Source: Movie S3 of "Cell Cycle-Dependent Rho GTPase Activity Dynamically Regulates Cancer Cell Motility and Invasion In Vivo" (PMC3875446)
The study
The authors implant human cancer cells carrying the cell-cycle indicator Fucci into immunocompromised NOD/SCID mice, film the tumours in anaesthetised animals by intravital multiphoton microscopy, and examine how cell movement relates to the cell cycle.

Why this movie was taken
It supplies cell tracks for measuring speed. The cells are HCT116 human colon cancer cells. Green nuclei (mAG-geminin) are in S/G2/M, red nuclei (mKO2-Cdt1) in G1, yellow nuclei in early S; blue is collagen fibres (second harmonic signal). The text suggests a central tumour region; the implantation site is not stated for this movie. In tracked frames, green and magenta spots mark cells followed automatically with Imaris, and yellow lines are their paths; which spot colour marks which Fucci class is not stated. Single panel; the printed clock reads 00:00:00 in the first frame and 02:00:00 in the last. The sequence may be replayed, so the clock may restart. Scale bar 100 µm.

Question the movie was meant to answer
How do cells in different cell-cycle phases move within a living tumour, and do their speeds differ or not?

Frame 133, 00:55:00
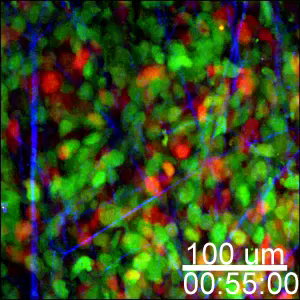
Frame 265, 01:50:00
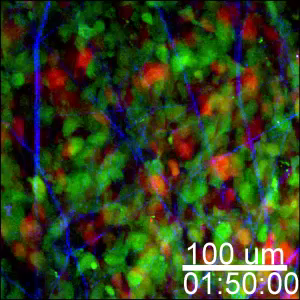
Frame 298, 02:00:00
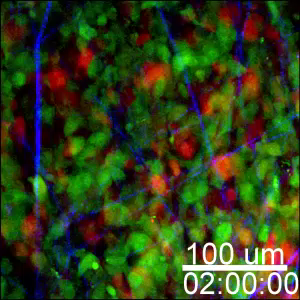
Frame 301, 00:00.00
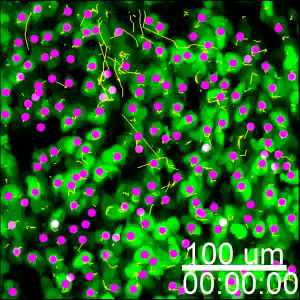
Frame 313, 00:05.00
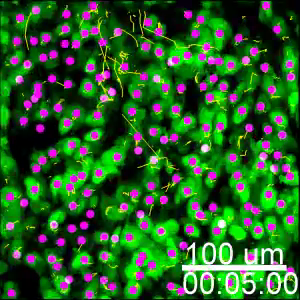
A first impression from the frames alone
A thin, stretched Cdt1-bearing body crosses the crowded tumour at leukocyte-like speed. Seen: a Cdt1-bearing body nearly 30 µm long slips past almost stationary nuclei after 01:40. It covers more than 80 µm in about 20 minutes, with a peak step of about 34 µm in 5 minutes, and the body is found at each stage of the path. Known: carcinoma cells in crowded tissue rarely move this fast, whereas leukocytes do. Inference: it may be an amoeboid G1 cancer cell, a cell carried in a channel or vessel, or a host phagocyte that took up labelled material. It is the longest path in the G1 set, so its identity matters for the phase comparison.

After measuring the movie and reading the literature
Thin red body slips through a packed tumour
In one living tumour where most cell nuclei barely move, one thin red-labelled body about 30 micrometres long stalls and then covers some 65 to 80 micrometres in 15 to 20 minutes along a curved route; what kind of cell it is, and what moves it, were not tested.

What cannot be tested comes first. The file holds projections of one recording, with no raw depth stacks, vessel dye or host-cell label. Cell identity, driving force and three-dimensional continuity are therefore open, and everything below rests on one body in one event.

Most nuclei in this HCT116 tumour scarcely move in two hours. In the upper field one red body does. With drift and brightness corrected and the static scene subtracted, it is a rod 25-30 um long and 8-10 um wide without green signal. It hardly moves from 01:30 to 01:40, is about 50 um further left at 01:50, about 65 um at 01:55 and about 80 um at 02:00. Size and summed brightness stay of one order as it disappears behind and reappears ahead. The corridor is blank earlier (score at most 8.7, against 35.5); 1 of 400 random paths and 20 of 5040 time reorderings did as well. The route was drawn after seeing the event.

Several measurements speak against a simple reading. At 01:45 the body is least clear and another red blob is brighter on the route; the body later merges with that blob. The 34 um step is the tracker's link into this frame. A collagen fibre appears and a bright spot is lost at about the same time, suggesting a shift of the sampled plane. Blind linking of moving blobs found fewer chains than shuffled data, 28 against 47.5. I therefore keep 15% for an artefact.

Green bodies occupied parts of the same route before and during the event, one pausing about 25 minutes, and the authors' green track follows a similar line. That these are one cell, in a shared gap, is inference; the green channel does not score highly along the red path in the late window (24.3).

A G1 tumour cell is the leading identity at about 45%: red only, nucleus-like area. Fast carcinoma cells reach 250 um/h, about this body's 20-minute average, so leukocyte-like speed alone does not make it a leukocyte. A host phagocyte (25%) and passive carriage (15%) remain.

The paper already draws this trajectory in Figure 1E, mirrored, and mentions streaming with blood flow. It does not discuss this body. Pooled red tracks number 259 and this one averages about 2.5 um/min by my estimate, so it can hardly affect the reported phase difference (inference). The other movies, 3 of 3 opened, do not test it. I rate it a modest single case of a known kind of behaviour.

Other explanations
1. Host neutrophil or macrophage loaded with mKO2 (25%). For: speed, thin shape; tumour neutrophils average 8.8 um/min on the day of injection; myeloid cells persist in NOD/SCID mice (established knowledge). Against: neutrophils in larger developed tumours are described as sessile; red-only signal although green debris should be common (inference). Test needed, not possible here: myeloid label.
2. Passive carriage in blood or another channel (15%). For: the authors write of 'streaming movement with blood flow'; a shared route would fit. Against: the red body stalls about 10 min and a green one about 25 min. Sluggish or plugged flow is not excluded. Test needed: vascular dye.
3. Separate bodies entering the projected depth in sequence, or a false tracker link (15%). For: the plane probably shifted at about 01:40-01:45; another red blob appeared then; 01:45 is ambiguous; 1 of 400 random paths matched; blind linking finds no excess over shuffled data. Against: similar size and summed brightness, vanishing behind as it appears ahead, ordered in time (20 of 5040 reorderings as good). Test needed: raw z-stacks.
4. Broadband autofluorescence: disfavoured, since green excess is near zero or negative, while the spot at (224,27) is bright in both. No full spectrum.
5. Lateral drift, bleaching, replay or SHG bleed-through: rejected as the cause of the displacement. An axial shift is not rejected (see 3).

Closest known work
Nearest opened: PMC4227649 (passages), intravital mammary carcinoma with fast locomotion at 22-250 um/h, singly or in streams. Same: fast carcinoma movement in vivo. Differs: other cell line, no cell-cycle marker. This body averages about 240 um/h over 20 min and about 300 um/h over 10 min, so at or just above that range. 
PMC3875446 (opened; source): same trajectory plotted, fast motion attributed in general terms to streaming with blood flow; shape, stall-and-dash and identity not discussed. 
PMC5997297 (passages): Fucci MDA-MB-231 under contact guidance in vitro, G1 faster and more persistent than S/G2; same theme, not in vivo. 
PMC6603174 (passages): tumour neutrophils 8.8 um/min early, sessile later. 
PMC6555099 (passages): review; myeloid cells take up tumour material. 
PMC6176993 (not opened, search listing only): invasion along stromal structures. 
Left as new: only the description of this one body's stretched shape and stall-and-dash, in a track already plotted.

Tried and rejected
Kept: three-channel drift measurement; temporal-median residuals; corridor kymographs with side-shifted corridors; random path placement; time reorderings; green and blue photometry; shape comparison with red nuclei. Rejected: automatic chain linking in all movies, which found no excess over shuffled data even in Movie S3 (28 against 47.5), so it neither supports the event nor tests its absence elsewhere. Dropped after checking: the claim that the gap rather than the phase sets speed (one event, no test). Searches on Fucci motility, fast carcinoma cells, streaming, tissue tracks and host-cell uptake returned no description of this event apart from the source.

